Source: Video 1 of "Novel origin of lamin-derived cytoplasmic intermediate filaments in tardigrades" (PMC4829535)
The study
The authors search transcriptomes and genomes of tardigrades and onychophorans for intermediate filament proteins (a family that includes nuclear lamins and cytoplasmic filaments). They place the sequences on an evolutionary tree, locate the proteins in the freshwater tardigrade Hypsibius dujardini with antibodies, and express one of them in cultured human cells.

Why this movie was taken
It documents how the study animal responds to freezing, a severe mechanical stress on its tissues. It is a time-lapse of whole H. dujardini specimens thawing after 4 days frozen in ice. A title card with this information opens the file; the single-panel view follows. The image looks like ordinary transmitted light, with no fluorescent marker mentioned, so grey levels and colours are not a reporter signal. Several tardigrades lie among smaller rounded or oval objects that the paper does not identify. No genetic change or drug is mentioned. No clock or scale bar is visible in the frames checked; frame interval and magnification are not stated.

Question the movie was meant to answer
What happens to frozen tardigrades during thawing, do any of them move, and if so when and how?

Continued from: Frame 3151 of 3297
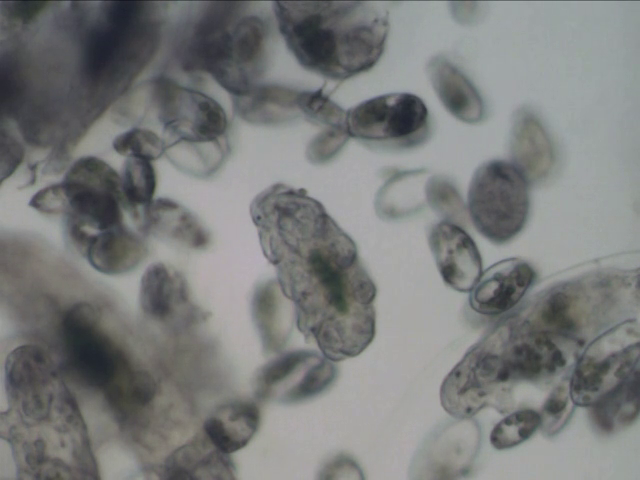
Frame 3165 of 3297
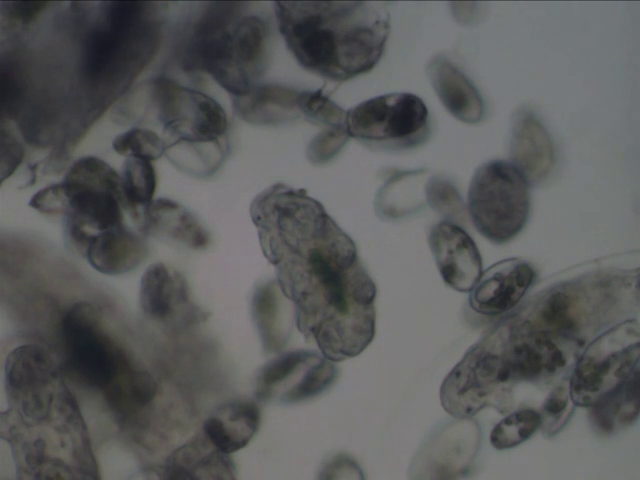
The tardigrades barely move here. In the animal beyond the central one's head, the claws keep their place over the oval body while the other hind leg and the trunk edge shift very slightly. The central animal's head and gut mass stay put. The whole view dims evenly, which is an editing fade, and the stretch probably lasts only about half a second in real time, so even a healthy animal could pause this long. Slight shifts in so short a time suggest that the active animal's muscles are still working as the scene ends.

The two-hour scene therefore closes with the animals near held postures and none walking. The leg cycling, trunk bending and whole-body travel seen earlier remain the evidence that some nerve and muscle survived freezing. A neighbour could have nudged an animal now and then, but that would not produce repeated folding and extension of single legs. Full locomotor recovery, and the fate of the motionless opposite animal, remain open.

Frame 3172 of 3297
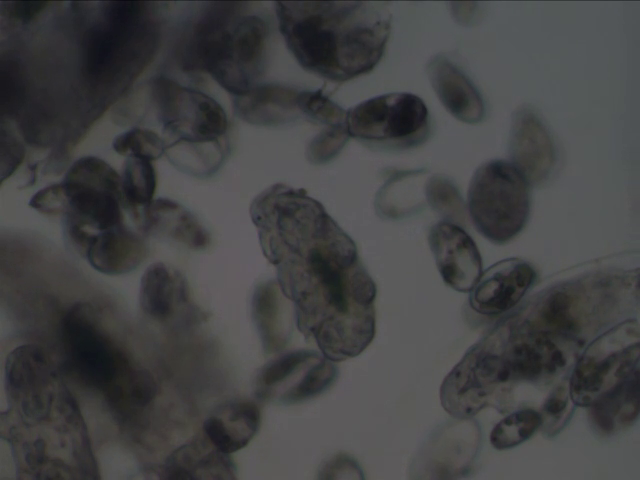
The tardigrades nearly hold their postures while the editing fade deepens. The claws beyond the central animal's head stay over the same oval body, though that animal's trunk still shifts very slightly. The claws by the large edge animal keep their angle, and the central animal's head, leg bulges and midgut mass do not visibly shift. This stretch probably lasts about a quarter of a second of real time, too short to add anything about recovery.

Holding still need not mean that muscle is inactive: the extended leg could be kept in place by body-cavity pressure, slight muscle tension or gripping claws, and these frames cannot separate them. The central animal's compact gut contents and continuous body outline still show no gross tearing two hours after thawing, although cell-level damage, and any role of intermediate filaments in limiting it, cannot be seen here.

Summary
*Hypsibius dujardini* moves by pulling muscles against a flexible cuticle and a pressurised body cavity, under ganglion control. Ice locked this system at the start (frames 1–288), and the melt itself was not shown. At 20 minutes after thawing, the animals lay extended in liquid and the central animal's hind claws were already twitching, in real time and at 10x, while its trunk stayed still. Before 40 minutes its third leg swung out, its hind leg drew in and its head leaned and rolled. Between 40 and 80 minutes it shortened, turned and rounded its legs while a second animal shifted its head. From 80 minutes another animal travelled into view, bent its trunk and moved its hind claws from one oval body to another, and a further animal's head came and went. At two hours, single legs folded and extended within about a second without walking, and the opposite animal stayed still. The likely sequence is recovery of ion gradients and energy supply, then single legs, then trunk, then coordinated travel, but only the movements were seen.

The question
The movie answers most of this. Some tardigrades did move after thawing, and the authors' closing card states that the species survives freezing. The first movement is the hind-claw twitching at 20 minutes (about frames 450–847). Leg swinging and head turning follow at 100x (frames 970–1093), then trunk shortening and turning (frames 1100–1898, 40–80 minutes). Whole-body travel by another animal begins just after 80 minutes (from about frame 1900), and leg cycling at true speed is clear at two hours (frames 2770–3151). Individual walking steps are not resolved, because the travel is shown at 100x. The melt and first 20 minutes are missing, so movement may have begun earlier, and there is no unfrozen control. The movie cannot show whether intermediate filaments protected the tissues.

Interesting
1. The central animal recovered in an order: hind claws (frames 450–847), third leg (by frame 1003), then head and trunk. It also shortened to about three-quarters of its 20-minute length by 100 minutes (frame 2297). Single legs may regain nerve drive before the circuits linking them, with trunk tone following. I am sure of the claw movement and fairly sure of the shortening, although rolling or tilt could contribute, and unsure of the cause. Muscle calcium imaging of many animals could test whether the hind legs regularly lead.

2. Recovery was uneven: the opposite animal never moved relative to its neighbours while at least four others appeared to move, one of them travelling. Local ice formation, size or feeding state may affect damage. I am fairly sure of the difference, but it may be only pausing. Tracking many animals for a day, with touch tests and viability dyes, would help.

3. The central animal's dark midgut mass stayed compact throughout, suggesting no gross gut rupture. I am fairly confident of that, but not of cell-level integrity. Feeding a fluorescent tracer before freezing and looking for leakage into the body cavity would test the epithelial barrier, ideally with intermediate filament levels reduced.

